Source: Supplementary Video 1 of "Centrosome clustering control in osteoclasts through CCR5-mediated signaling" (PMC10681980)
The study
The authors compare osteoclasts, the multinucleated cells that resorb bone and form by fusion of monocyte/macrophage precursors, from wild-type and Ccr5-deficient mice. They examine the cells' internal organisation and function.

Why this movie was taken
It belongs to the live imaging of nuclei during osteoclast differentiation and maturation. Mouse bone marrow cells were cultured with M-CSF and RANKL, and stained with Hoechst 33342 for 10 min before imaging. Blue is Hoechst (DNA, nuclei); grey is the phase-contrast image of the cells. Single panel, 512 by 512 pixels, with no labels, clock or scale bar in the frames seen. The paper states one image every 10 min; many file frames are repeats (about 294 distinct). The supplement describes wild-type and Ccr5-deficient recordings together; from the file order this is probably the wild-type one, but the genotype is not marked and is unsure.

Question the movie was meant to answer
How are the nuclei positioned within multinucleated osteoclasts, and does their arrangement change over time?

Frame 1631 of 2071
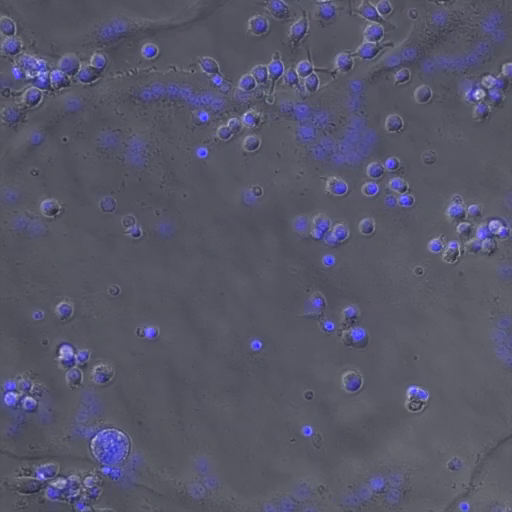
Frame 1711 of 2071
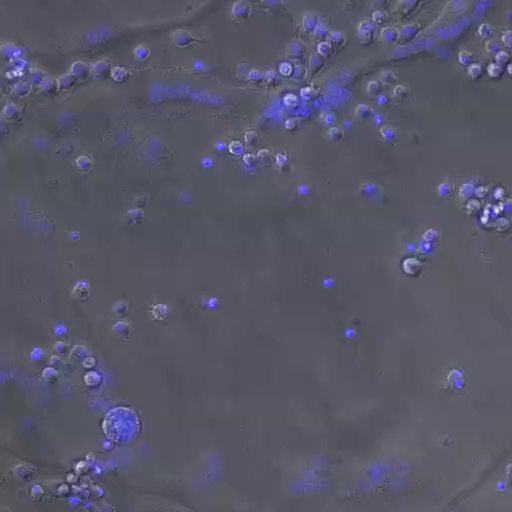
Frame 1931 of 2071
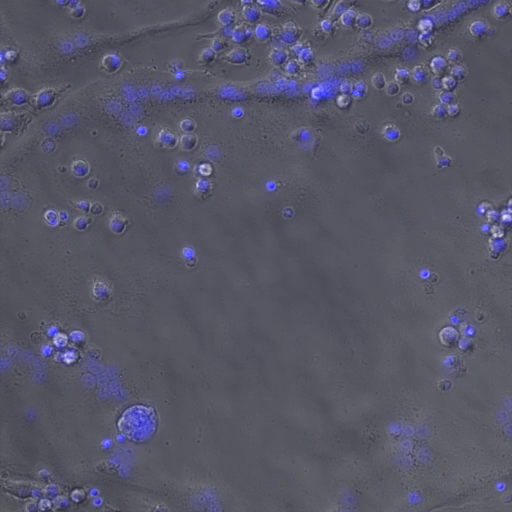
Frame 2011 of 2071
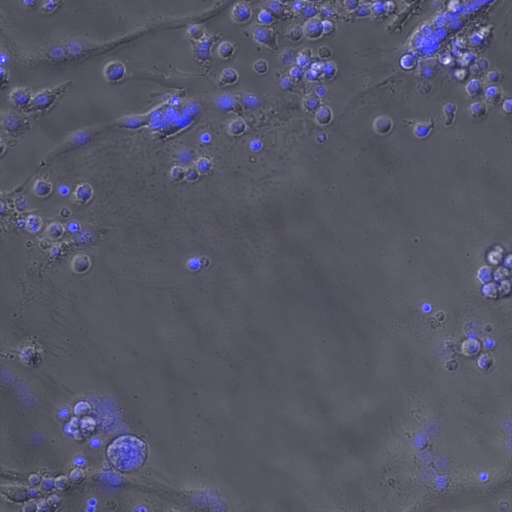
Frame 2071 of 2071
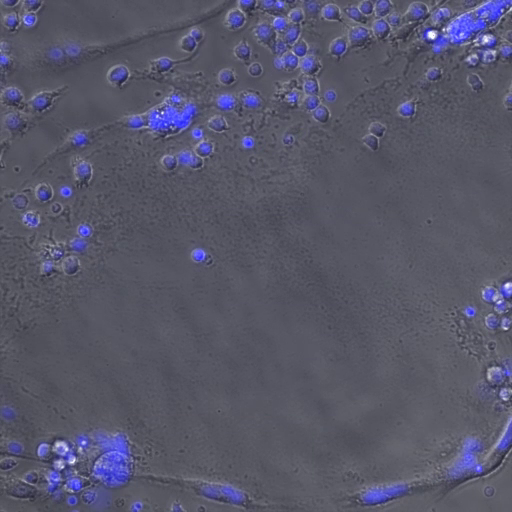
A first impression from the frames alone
The nuclei-loaded rim tightens into a cable, parts, and the collapse spreads to the opposite side. The upper right margin is already straight and raised by 1711, long before the nuclei form a thin continuous file (1931-1952). By 2011 the upper rim has split into two compact nuclear masses, and by 2071 the lower nuclei are packed along a thickened rim. Actomyosin tension against failing adhesion would explain slow tightening, fast parting and spread, but neither is labelled. The early tightening could be a forerunner of collapse. It also raises the possibility that the final ring-like peripheral arrangement is partly a pre-collapse state rather than mature organisation.

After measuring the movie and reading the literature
Dying giant bone cell's nuclei-packed edge snaps apart
In two of two filmed giant bone-resorbing cells that collapsed, a nuclei-bearing edge thinned to a cable and snapped while other parts of the cell collapsed up to about an hour earlier or later, but the line-up of nuclei along that edge existed for hours before and did not by itself predict the snap.

The hours-long warning sign proposed by the first reader is not supported, and the mechanism could not be tested: there is no actin, adhesion or death label. What is seen is a repeatable way of collapsing, in two of two filmed osteoclasts.

A very large osteoclast carries many nuclei in a file along its upper edge. The recording holds 208 images, about 34.5 h. The scalloped margin keeps its position for over 12 h. Near frames 1957-1969 it leaves the dish, fibres remain at the old edge, it becomes a thin cable, and by about frame 1989 it has parted. One mass recoils about 28 pixels in the next interval while a neighbour's nuclei barely move. The lower rim brightens and thickens about 30 min after parting, 60 min after first release.

Against slow tightening, the band of nuclei never narrows, the file was already continuous many hours earlier, and the edge deviates no more from a line 14 h before rupture than 2 h before, with a bowed state between. A raised single-file rim at frames 1301-1461 relaxes, and the one neighbour followed keeps a straight raised rim for 12 h. In favour of a short early phase, tortuosity reaches its lowest values and the file brightens over the last hour. That is as likely the beginning of collapse as a forerunner.

The second recording, identified as wild-type by Figure 2C, shows a rim file, a cable and parting, with clusters compacting about 70 min apart. There most nuclei were internal, and an internal cluster collapsed before the rim parted. So a peripheral ring is not a general pre-collapse state, and rim parting is not a necessary trigger. The main movie is probably Ccr5-deficient, by exclusion only.

Death-linked regional detachment with recoil fits best. Apoptosis rests on the Methods statement. Jansen and colleagues already showed nucleated compartments whose thin bridges break, some with apoptotic nuclei, and death of giant osteoclasts on plastic is known. What is left is the timing: sectors of one shared cytoplasm collapsing 30-70 min apart, in two cells. With 10-min sampling and no exposure control, cause and direction remain open, and light damage is not excluded.

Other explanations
1. Hours-long tightening predicts rupture. FOR: tortuosity and ridge brightness change over the last ~1 h. AGAINST: reversible earlier episode, flat width, 1 of 1 neighbour rim that did not part (few nuclei, so an imperfect control). 10%.

2. Peripheral ring is a general pre-collapse state. FOR: in both cells some nuclei lined a rim for 2 h or more before it parted. AGAINST: in Video 2 most nuclei were internal and compacted in place; in the main movie the file existed many hours before. 5%.

3. Fission into viable daughters (PMC3349023). FOR: nucleated compartments, thin bridge that breaks; that paper also reports rounded, partly detached parts that re-attach. AGAINST: compaction, brightening, granules, debris. The main movie ends about 80 min after parting, so recovery there is not excluded; in Video 2 masses stay compact to the end of the file, about 5 h. 8%.

4. Light or Hoechst damage as trigger. No unexposed control. Cannot be excluded; about 30% as contributor. It changes the trigger, not the sequence.

5. Drift, focus or repeats. The neighbour's nuclei do creep (about 29 px in x over images 171-208), so they are an imperfect reference, but not on the scale of the recoil in one image. Rejected.

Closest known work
Nearest: PMC3349023 (opened, passages), Osteoclast Fusion and Fission. Same: time-lapse of mouse marrow osteoclasts, nucleated compartments joined by thin off-substrate bridges that break, some compartments with apoptotic nuclei. Differs: motile daughters over hours, mostly functional. Left as new: an existing nuclei-lined rim that becomes the bridge and parts during collapse, with other sectors out of step by 30-70 min, in 2 cells.

PMC10703810 (opened, passages): osteoclasts on plastic enlarge until apoptotic death; fusion, fission and apoptosis counted. No rim mechanics in passages read.

PMC10681980 (source, opened).

Not opened, search results only: PMC7938889 (osteomorph fission in vivo); PMC2330067 (formation and death dynamics); PMC1779809 and PMC10834693 (adhesion architecture, RHOA and actin ring).

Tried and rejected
- Band-width tightening: no trend.
- Straightness as an hours-ahead warning: an earlier reversible state has similar deviation. Tortuosity and ridge brightness do change in the last ~1 h, and are kept as evidence for a short early phase.
- Matching the main movie to knockout panels: none.
- Neighbour nuclei as drift reference: usable per step, imperfect over hours.
- Lower-strip blue area: falls from about 4460 to 3000 px over images 171-200, before the rim collapse; ambiguous (packing, out-of-frame movement or dimming) and not used for onset.
- Whole-frame blue: uninformative.
- Video 2 frames with white decoding defects: excluded.

